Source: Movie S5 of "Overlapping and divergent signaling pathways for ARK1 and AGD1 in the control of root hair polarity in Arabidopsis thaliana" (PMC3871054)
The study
Root hairs are tubular outgrowths of root epidermal cells that elongate at their tip. The authors compare Arabidopsis thaliana mutants lacking ARK1, an armadillo repeat-containing kinesin, or AGD1, an ARF-GAP, using double mutants and live imaging of fluorescent markers to ask how each protein contributes to root hair polarity.

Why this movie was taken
It shows one living root hair of an ark1 mutant seedling expressing EYFP-ROP2, a fluorescently tagged small GTPase used as a polarity marker; a separate movie shows a wild-type hair. The single greyscale channel is EYFP-ROP2 (brighter means more signal). Spinning-disc confocal, 63x water-immersion objective; each frame is described as a projection of optical sections taken 1 µm apart. There are 54 frames, about 1 min apart; the printed clock (h:min:s) runs from 0 to about 53 min (caption: 1 h). No scale bar in the frames. Single panel.

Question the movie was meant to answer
Where is EYFP-ROP2 in the ark1 root hair over time, and how does its distribution relate to the cell's growth and shape?

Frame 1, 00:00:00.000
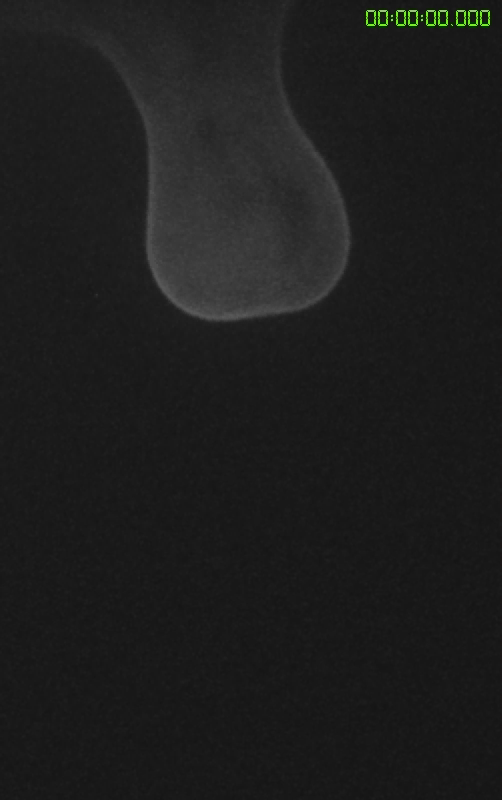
This young root hair is a single epidermal cell pushing out a tube, and its shape is set by where it inserts new membrane and wall. In root hairs generally, ROP2, a lipid-anchored Rho-type GTPase, accumulates at the plasma membrane of the growing apex. There its active form promotes a tip-focused calcium gradient, reactive oxygen production, fine actin and exocytosis, while microtubules help keep the growth site single and centred. ARK1, a microtubule-associated kinesin, is missing here, so the movie asks whether the ROP2 patch stays in one place, drifts or splits, and whether cell shape follows. EYFP reports where ROP2 is, not whether it is active.

At the start the hair is short and swollen, with a dome wider than the neck joining it to the epidermal cell and a broad, flattened, slightly lopsided apex. Its past expansion was therefore spread over a wide surface rather than held to a narrow point. ROP2 lines the cell edge and is only modestly enriched along the apical membrane, most on one side of the flattened front; the rest is a diffuse interior haze, probably cytoplasmic, with dimmer areas that may be vacuole. That weak, off-centre enrichment could mark the next growth site, but one frame cannot show whether the hair is elongating.

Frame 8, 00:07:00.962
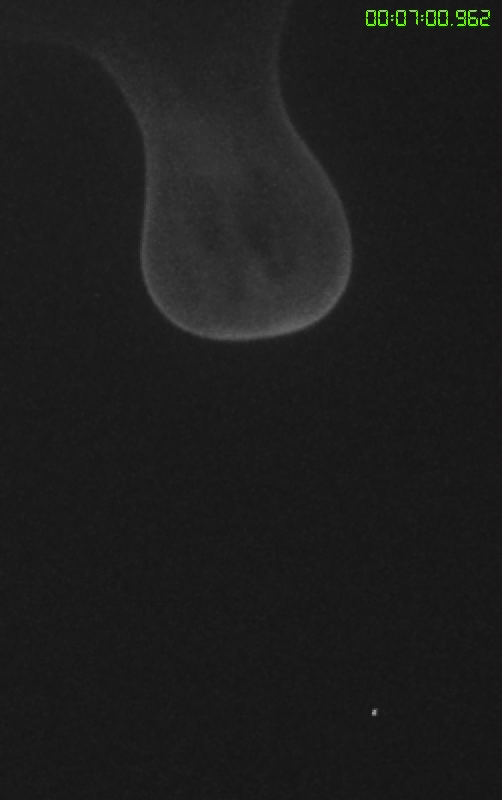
The hair is growing, and ROP2 moves to a new place on its apex just before that place bulges forward. For the first few minutes growth is broad and includes the side that carried the early enrichment. From about 2 to 5 min, ROP2 builds up on the opposite, flattened and lagging side of the front, as a membrane patch with a hazy cytoplasmic halo. By 7 min the halo has faded and ROP2 lines a broader apical crescent, still strongest toward that side. The flat shoulder has filled out into a rounder dome, while the side that lost its enrichment has almost stopped advancing. The early enrichment therefore did match growth at first, and growth followed ROP2 when it left.

This order fits ROP2 recruiting local exocytosis, though vesicle delivery could equally be bringing ROP2 there. The apex advances by about 8% of the starting dome width and the dome widens slightly, so expansion is still poorly focused. Inside, a brighter band, probably a cytoplasmic strand between vacuole lobes, leads toward the patch at 5 min and may be a supply route.

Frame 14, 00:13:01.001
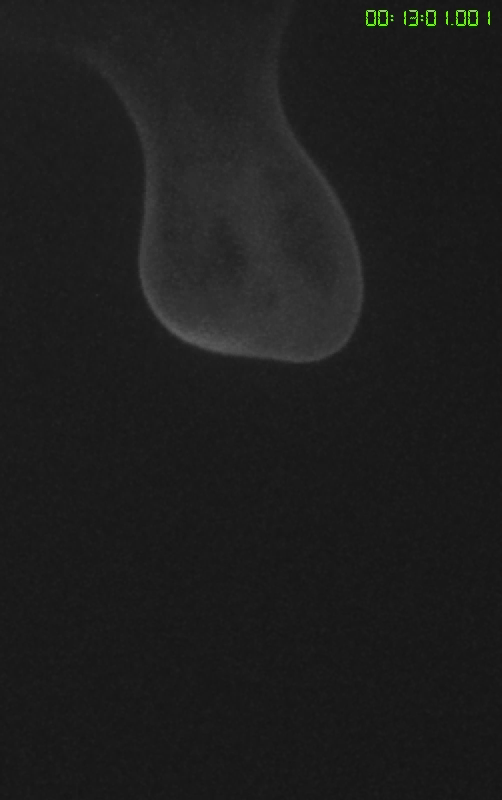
The hair is growing toward one side, and its ROP2 domain has now switched to the other. Until about 9 min ROP2 stays strongest on the side that had just filled out. That shoulder keeps pushing forward and outward, fastest at 8 to 11 min, and advances by about 15% of the starting dome width while the opposite shoulder barely moves, so the front becomes flat and then oblique. From about 10 min ROP2 weakens on the advancing side and spreads along the front. By 13 min it is concentrated on the lagging shoulder, with a cytoplasmic haze behind it, and the leading bulge is left with little enrichment.

The bulge therefore goes on expanding for some minutes after ROP2 declines there, but already more slowly by 13 min, perhaps because its newly deposited wall is still extensible for a while. A patch plus haze on the lagging side also preceded the previous bulge, so growth may turn that way next. Without ARK1, the domain probably is not being held in place, although this hair alone cannot establish that. The dim vacuole-like areas rearrange from minute to minute, showing an active cytoplasm.

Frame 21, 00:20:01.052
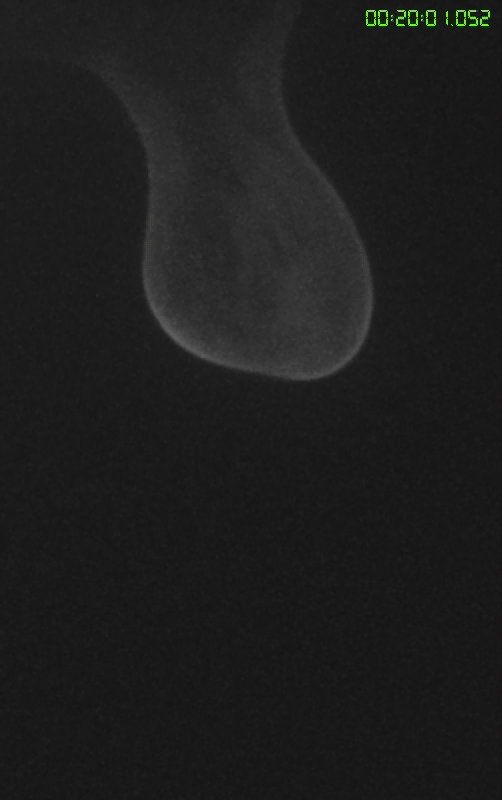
With ROP2 gone from it, the leading bulge slows sharply, and growth begins to recentre without yet reaching the shoulder where ROP2 now sits. ROP2 stays enriched on the lagging shoulder to about 16 min, while the bulge moves on and leaves a shallow hollow between the two. A cytoplasmic haze returns behind the shoulder patch at 18 min and fades by 19 min. By 20 min, membrane ROP2 extends along most of the front, from that shoulder round to the bulge, and the hollow has become a smoother but still oblique curve.

The predicted turn is therefore partial. The bulge's outer side advances at less than a third of its previous pace, and the fastest advance shifts from that side to the middle of the front, but the lagging shoulder itself gains only about 2% of the starting dome width. The tip gains about 7%, most of it before 16 min. Losing ROP2 was thus followed by slower growth, while gaining it was not enough to make the shoulder bulge. Perhaps the shoulder patch is poorly activated or its wall resists expansion; EYFP-ROP2 cannot distinguish these. A domain this broad fits the persistently wide dome.

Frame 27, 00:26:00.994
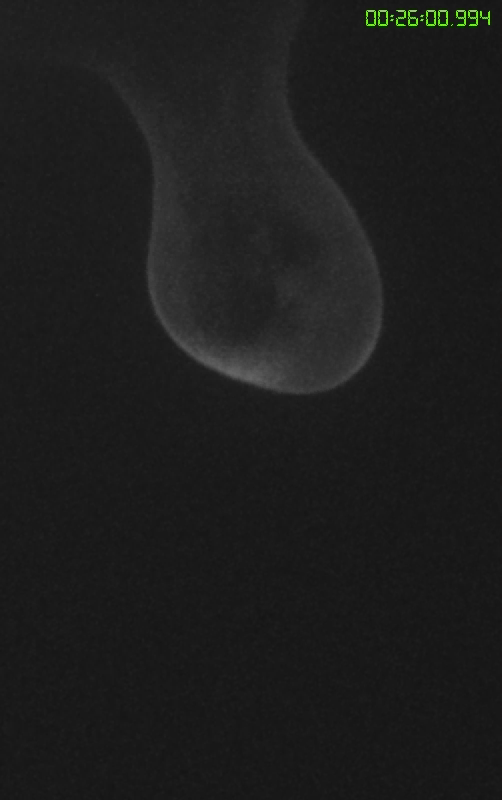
ROP2 leaves the broad front and reassembles as the most compact apical patch of this interval, so the hair can still concentrate its polarity machinery but does not hold it in place. The enrichment shifts from the lagging shoulder toward the leading bulge by about 23 min, then weakens at 24 min. It returns at 25 min along the oblique flank between shoulder and bulge, and by 26 min it is a strong membrane patch with a cytoplasmic haze behind it. Because the domain fades before returning elsewhere, local loss and renewed recruitment are more likely than sliding along the membrane, though minute-spaced frames cannot exclude rapid movement.

Meanwhile growth stays slow and broad: the tip advances only about 6% of the starting dome width, and the fastest expansion is across the middle of the front, between the bulge and the flank, rather than on the bulge's outer side. The flank beneath the new patch is still flattened but is moving forward slightly faster than before. Since ROP2 has so far tended to change before growth does, whether this compact patch speeds up the flank is the next test.

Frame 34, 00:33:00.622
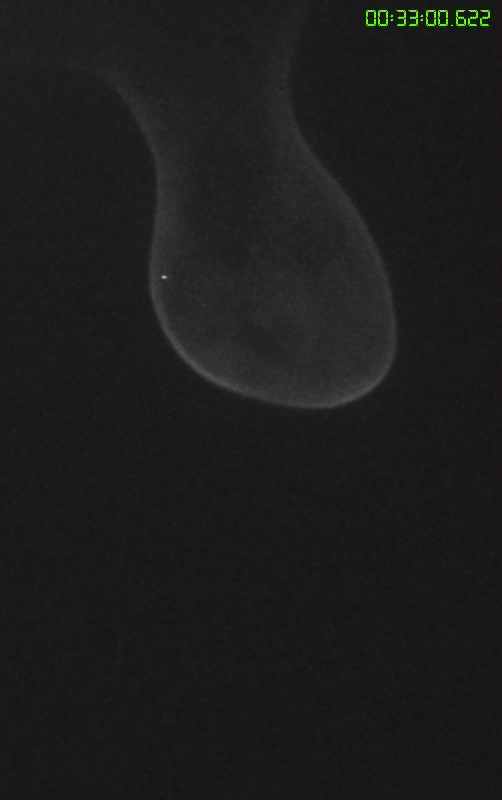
The hair loses its compact ROP2 patch within about a minute and then carries two ROP2 domains at once, with growth speeding up beside both. At 27 min the patch weakens and its haze spreads along the front. From 27 to 32 min membrane ROP2 is enriched on the lagging shoulder and, more weakly, on the outer side of the leading bulge, with a dimmer stretch at the bulge's apex between them. A diffuse haze lies behind the shoulder domain at 30 to 31 min. By 33 min the haze has faded and the apical gap has filled, so ROP2 forms a thin membrane line from the lagging shoulder round to the bulge.

The tip advances by about 7% of the starting dome width, but the bulge's outer side gains about 10%, and the flank and lagging shoulder advance roughly half as fast again or more compared with the previous interval. Both parts with ROP2 therefore expand faster, which widens the dome and keeps it oblique. The flank does not form a separate bulge, perhaps because growth is shared between two sites. Local secretion at each would explain the shape, though secretion is not visible here. The dim vacuole-like regions also become less distinct, so cytoplasm has probably redistributed within the dome.

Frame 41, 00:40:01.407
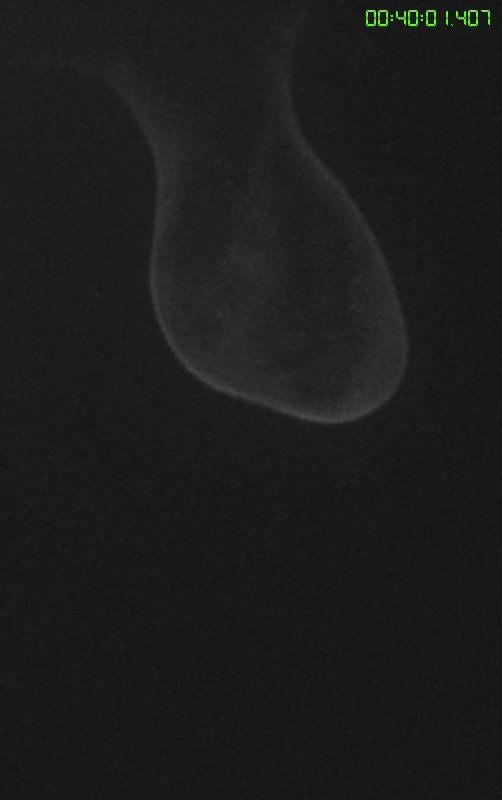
The hair commits growth to its leading bulge as the ROP2 domain on the lagging shoulder weakens. ROP2 still lines the whole front at 34 to 36 min, then dims on the shoulder and, from about 37 min, becomes relatively stronger at the bulge's apex. By 40 min a thin, weak line is clearest from the flank to that apex. The bulge advances about 9% of the starting dome width and pushes outward. The flank, which had been moving with it, gains only about a third as much and slows through the interval, so a shallow hollow reopens by about 38 min. No compact patch forms, so slow growth evidently does not require strong visible enrichment.

Inside, a small brighter body appears mid-dome at 34 min, shifts toward the neck and lagging side, and is no longer distinct by 38 min. It is probably cytoplasm where strands meet; a nucleus is possible but unmarked. A strand then runs from the neck toward the lagging shoulder, beside a large dim area, probably vacuole, extending close behind the bulge. Having cytoplasm directed there does not keep the shoulder growing.

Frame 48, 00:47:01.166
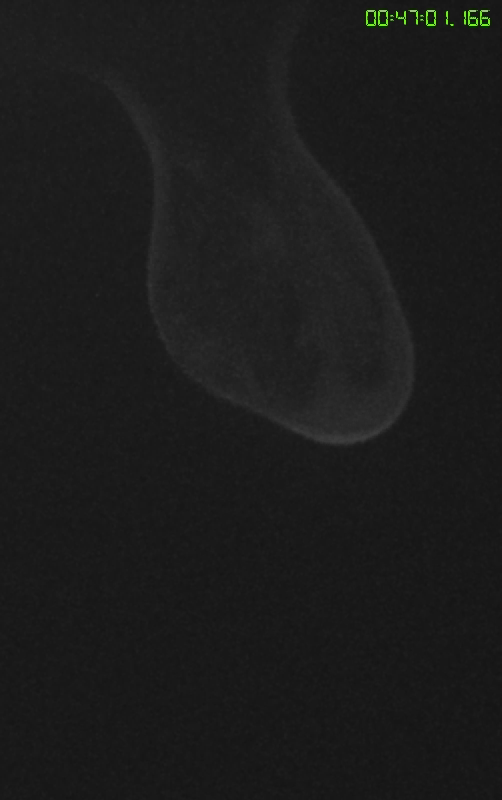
The hair now keeps its ROP2 domain on the bulge that is growing, the closest match between marker and expansion since the domain began wandering. Haze gathers behind the bulge at 41 min and membrane enrichment nearly fades at 42 min. By 43 min ROP2 has returned as a short crescent on the bulge, first toward its outer side and then at its apex. It stays there through 46 min, extending somewhat toward the flank before weakening at 47 min. The lagging shoulder has lost its distinct line; overall dimming, probably bleaching, makes this relative contrast more reliable than absolute brightness.

The bulge advances about 10% of the starting dome width, faster after 45 min, while the flank and shoulder almost stop. Growth at the flank thus ends as its ROP2 disappears. The hair is becoming a blunt, oblique lobe narrower than the old dome. Recruitment at one site probably reinforces growth there; because the bulge was already expanding and had carried ROP2 on and off, which of the two holds the other in place cannot be told. Cytoplasm now fills much of the bulge, with a dim, probably vacuolar area behind the flank.

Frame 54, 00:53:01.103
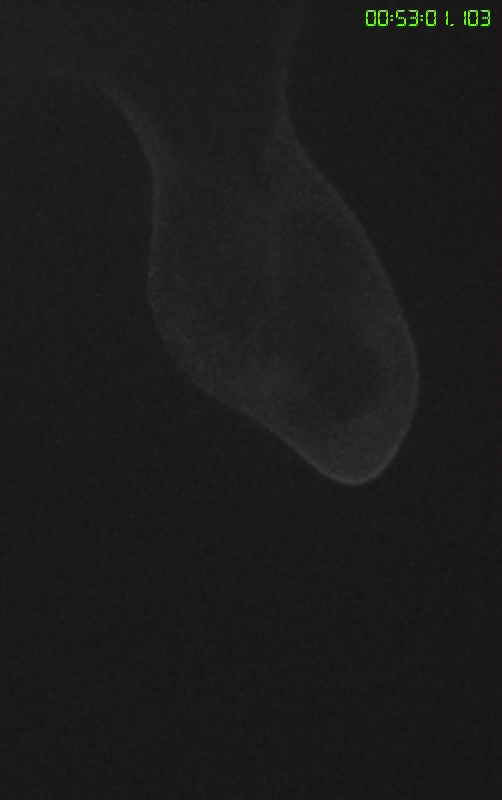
The hair now grows faster and more narrowly, with ROP2 held at one apex: the closest it has come to focused tip growth. The bulge advances about 17% of the starting dome width in six minutes, roughly twice the previous rate and quickest in the last two or three. Its end tapers while the lagging shoulder stays put, so the flank between them becomes concave. ROP2 remains as a thin crescent at the bulge's tip, weaker at 50 min but not relocating, and shorter by 53 min as the tip narrows.

Because ROP2 settled here before most of this narrowing and acceleration, a stable domain probably helps confine secretion to one place, although the bulge itself formed earlier. Cytoplasm occupies the apex with a dim, probably vacuolar area behind it, an arrangement typical of growing root hairs.

So this *ark1* hair can polarise ROP2 but took most of the movie to keep it in one place, leaving a wide base and an off-axis tip. In the study's wild-type EYFP-ROP2 hair, by contrast, a single crescent stays near the centre of the tip while the tube elongates steadily at constant width. That difference fits a role for ARK1 in holding the domain, but one hair of each genotype, at different stages of outgrowth, cannot prove it.

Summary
Root hairs elongate by adding membrane and wall at the apex. Active ROP2 is known to promote this through calcium, reactive oxygen, actin and exocytosis. This *ark1* hair started as a swollen dome with weak, off-centre ROP2 enrichment. From 2 to 5 min ROP2 moved to one flattened shoulder, which became the leading bulge and grew fastest at 8 to 11 min. ROP2 then switched to the lagging shoulder by 13 min; the bulge slowed and growth drifted back toward the middle of the front. A compact flank patch formed at 25 to 26 min and dispersed within about a minute. From 27 to 32 min ROP2 occupied two domains, on the lagging shoulder and the bulge's outer side, and both regions expanded faster, widening the dome. The shoulder domain then faded and the flank stopped. From about 43 min ROP2 stayed on the bulge, and by 53 min the tip was narrower and advancing faster. Allowing for specimen drift, the hair gained roughly two-thirds of its starting dome width. Its wide base and oblique tip preserve its earlier, poorly focused expansion.

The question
EYFP-ROP2 was at the apical membrane throughout, but its enrichment moved among the leading side (5 to 9 min), lagging shoulder (13 to 20 min), flank (26 min), two separate sites (27 to 32 min) and the bulge apex (43 to 53 min). Brightness and expansion did not match minute by minute, but they were related with a delay: local growth followed local ROP2 best about 2 to 4 min later. The response was incomplete, because ROP2 on the lagging shoulder never made it bulge. A wandering or divided domain accompanied wide, slow growth, and a settled one accompanied focused growth. In the study's wild-type hair, one ROP2 crescent stayed near the tip centre and the tube lengthened by about four of its own widths in 39 min. The movie answers the descriptive question clearly for this cell. It shows neither ROP2 activity nor causation, and single hairs cannot assign the behaviour to ARK1 loss, although other *ark1* (*mrh2*) alleles also have wavy or branched hairs and disordered cortical microtubules, and become bulbous when ROP2 is made constitutively active (PMC2031828).

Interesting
1. ROP2 patches can appear with a cytoplasmic haze behind them, and both can weaken or spread within about a minute (26 to 27 min). This could reflect pulses of vesicle delivery and removal, or cytoplasm moving into place. I am confident of the association, not its cause. Faster imaging with ROP2, a free cytoplasmic marker and a vesicle marker would separate these.

2. Growth lagged ROP2 by a few minutes and continued for a while where ROP2 had left. The delay could be the time needed to secrete and loosen wall, with older wall at the shoulder resisting, or ROP2 and growth could share an upstream cause. The lag is clear in this hair; its explanation is speculative. An active-ROP biosensor, calcium imaging and wall-stiffness measurements could test it.

3. For about five minutes the hair had two ROP2 domains and two regions of faster growth, and one then won. This may be a failed start of branching, resolved by competition for ROP2 or its activators. I am fairly sure of the two domains and unsure of the competition. Longer movies of many *ark1* and wild-type hairs, plus local ROP activation, could test it.

